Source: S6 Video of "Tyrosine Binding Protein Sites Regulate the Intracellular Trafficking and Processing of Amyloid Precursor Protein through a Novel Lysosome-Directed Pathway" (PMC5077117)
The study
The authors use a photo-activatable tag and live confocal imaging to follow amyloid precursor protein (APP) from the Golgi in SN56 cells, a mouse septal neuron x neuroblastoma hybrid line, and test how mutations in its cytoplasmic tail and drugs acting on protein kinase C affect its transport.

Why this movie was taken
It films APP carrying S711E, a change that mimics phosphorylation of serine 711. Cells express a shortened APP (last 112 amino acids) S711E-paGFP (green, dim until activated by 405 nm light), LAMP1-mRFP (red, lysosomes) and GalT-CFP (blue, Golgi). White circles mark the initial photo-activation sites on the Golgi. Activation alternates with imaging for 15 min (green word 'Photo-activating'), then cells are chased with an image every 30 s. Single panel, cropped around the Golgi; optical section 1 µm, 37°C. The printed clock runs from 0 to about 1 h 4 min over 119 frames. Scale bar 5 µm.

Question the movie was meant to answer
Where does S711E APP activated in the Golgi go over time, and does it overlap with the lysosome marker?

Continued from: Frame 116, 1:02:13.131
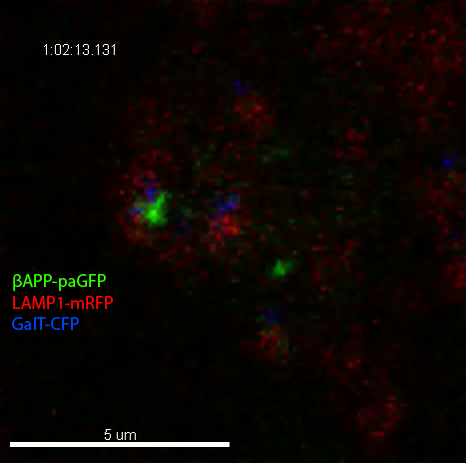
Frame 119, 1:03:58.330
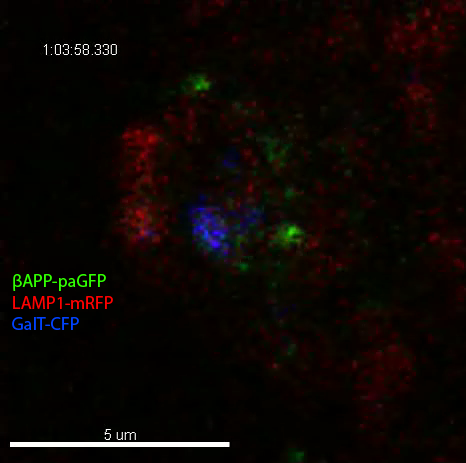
By the end of the chase, the Golgi keeps its GalT but holds little activated APP-S711E, and most of the paGFP has gone from the section rather than moved elsewhere within it. Total signal is about one-sixteenth of its level late in activation, whereas LAMP1, which fades mainly by bleaching, has lost only a little over half. What remains lies mainly in separate compartments. Between 1:02:13 and 1:02:48 the large GalT patch and two-part LAMP1 chain return together while the wedged APP compartment vanishes. This joint change points to a focal shift, so the compartment's fate is unknown and the GalT shrinkage I noted earlier was not real Golgi loss.

GalT then stays strong for over a minute with only traces of APP at its margin, so focus cannot explain the empty Golgi. Export is the likely cause, with some paGFP bleaching possible. One APP body remains about 1.8 µm from the patch, and another above the LAMP1 chain loosens and dims by 1:03:58; both are probably endosomes, the second perhaps the earlier body there returning.

Neither overlaps LAMP1 appreciably, and the chain is almost free of paGFP. S711E APP therefore leaves the Golgi without visible lasting lysosomal accumulation here, although γ-secretase release of the tagged tail, degradation, acid quenching or unsampled planes could hide delivery.

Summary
APP passes through the Golgi and is sorted in trans-Golgi membranes, where adaptors read tail motifs such as the one containing serine 711. Dark paGFP-tagged S711E APP was activated there, beside LAMP1 lysosomes only a micron or so away.

Activated APP spread over the GalT ribbon within 25 s. By 4–6 min it concentrated in GalT-poor domains and rounded compartments, and by 8–12 min similar bodies lay outside the ribbon, while total paGFP levelled off from about 6:30. At 12:03–14:56 an APP-rich, GalT-poor membrane stayed attached to a GalT bar, probably as a trans-Golgi exit domain.

During the probable chase, from about 14–15 min, the diffuse pool thinned while bright bodies about 0.5 µm wide persisted, probably endosomes. In the Golgi, paGFP relative to GalT fell roughly threefold between 15–24 min and the end, when only traces remained beside GalT. Total paGFP in the section fell about sixteenfold, far more than LAMP1 did, and two dimming APP bodies remained nearby. Export probably explains the emptying of the Golgi; bleaching, movement out of the section and cleavage of the tagged tail, which γ-secretase is known to release (PMC4237969), could explain why the signal does not reappear elsewhere. Focal shifts caused abrupt swings in all markers (4:18, 6:28, 12:03, 31:16, 1:02:48). At other times only the paGFP image was disturbed (11:11, 37:06–38:17, 42:56–44:06, 50:31).

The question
The movie answers partly. S711E APP appears to leave the Golgi for rounded, GalT-poor compartments that mostly lack LAMP1 (5:35, 12:55, 27:11), and the Golgi is nearly empty of it by 1:03:58. Contact or limited overlap with LAMP1 recurs (7:19, 13:46, 26:00–27:11, 31:51–36:31), but none becomes lasting accumulation. Up to about 30 min, only some 4–13% of paGFP near the Golgi lay over LAMP1, no more than the LAMP1 area alone predicts, so at most minor delivery is supported.

Single-plane imaging cannot separate fusion from close apposition, and no carrier was tracked from Golgi to destination. Tail cleavage, acid quenching or degradation could hide delivered APP, and the weaker LAMP1 signal at the end makes late overlap harder to detect. In the companion wild-type and S711A cells, paGFP correlates with LAMP1 late in activation (r about 0.3–0.5, against about 0 here), which fits reduced delivery of S711E. But the Y709A cell, reported not to deliver APP to lysosomes, also reaches 0.2–0.3, so one cell per construct cannot establish the effect.

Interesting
1. Large APP compartments lacking GalT and LAMP1 are long-lived. One body beside the inner Golgi border can be followed from about 4 to 30:41, with brief gaps, and others persist at 38:51–44:41. They could be early or recycling endosomes holding APP after Golgi exit or internalisation; in other cells this phosphomimetic change increases retromer retrieval and lowers lysosomal targeting (PMC2994555). Moderately confident that they are distinct organelles, less so of their identity or of unbroken identity across the gaps. Test with Rab5, Rab11 and retromer markers, with and without blocked endocytosis, using fast 3D imaging.

2. APP occupies a GalT-poor extension at one end of the GalT bar for about three minutes (12:03–14:56). This could be a stable sorting domain rather than a short-lived tubule. Moderately confident. Test with TGN46, adaptor and clathrin markers, and by bleaching the extension to measure refilling.

3. GalT puncta sit in or against LAMP1 bodies at 0:00, 5:35 and 27:11. They could reflect Golgi–lysosome contacts or lysosomal turnover of the Golgi enzyme. Confident of the overlap, not of its cause; CFP bleed-through or overexpression is possible. Test with endogenous Golgi markers, correlative electron microscopy and lysosomal protease inhibitors.

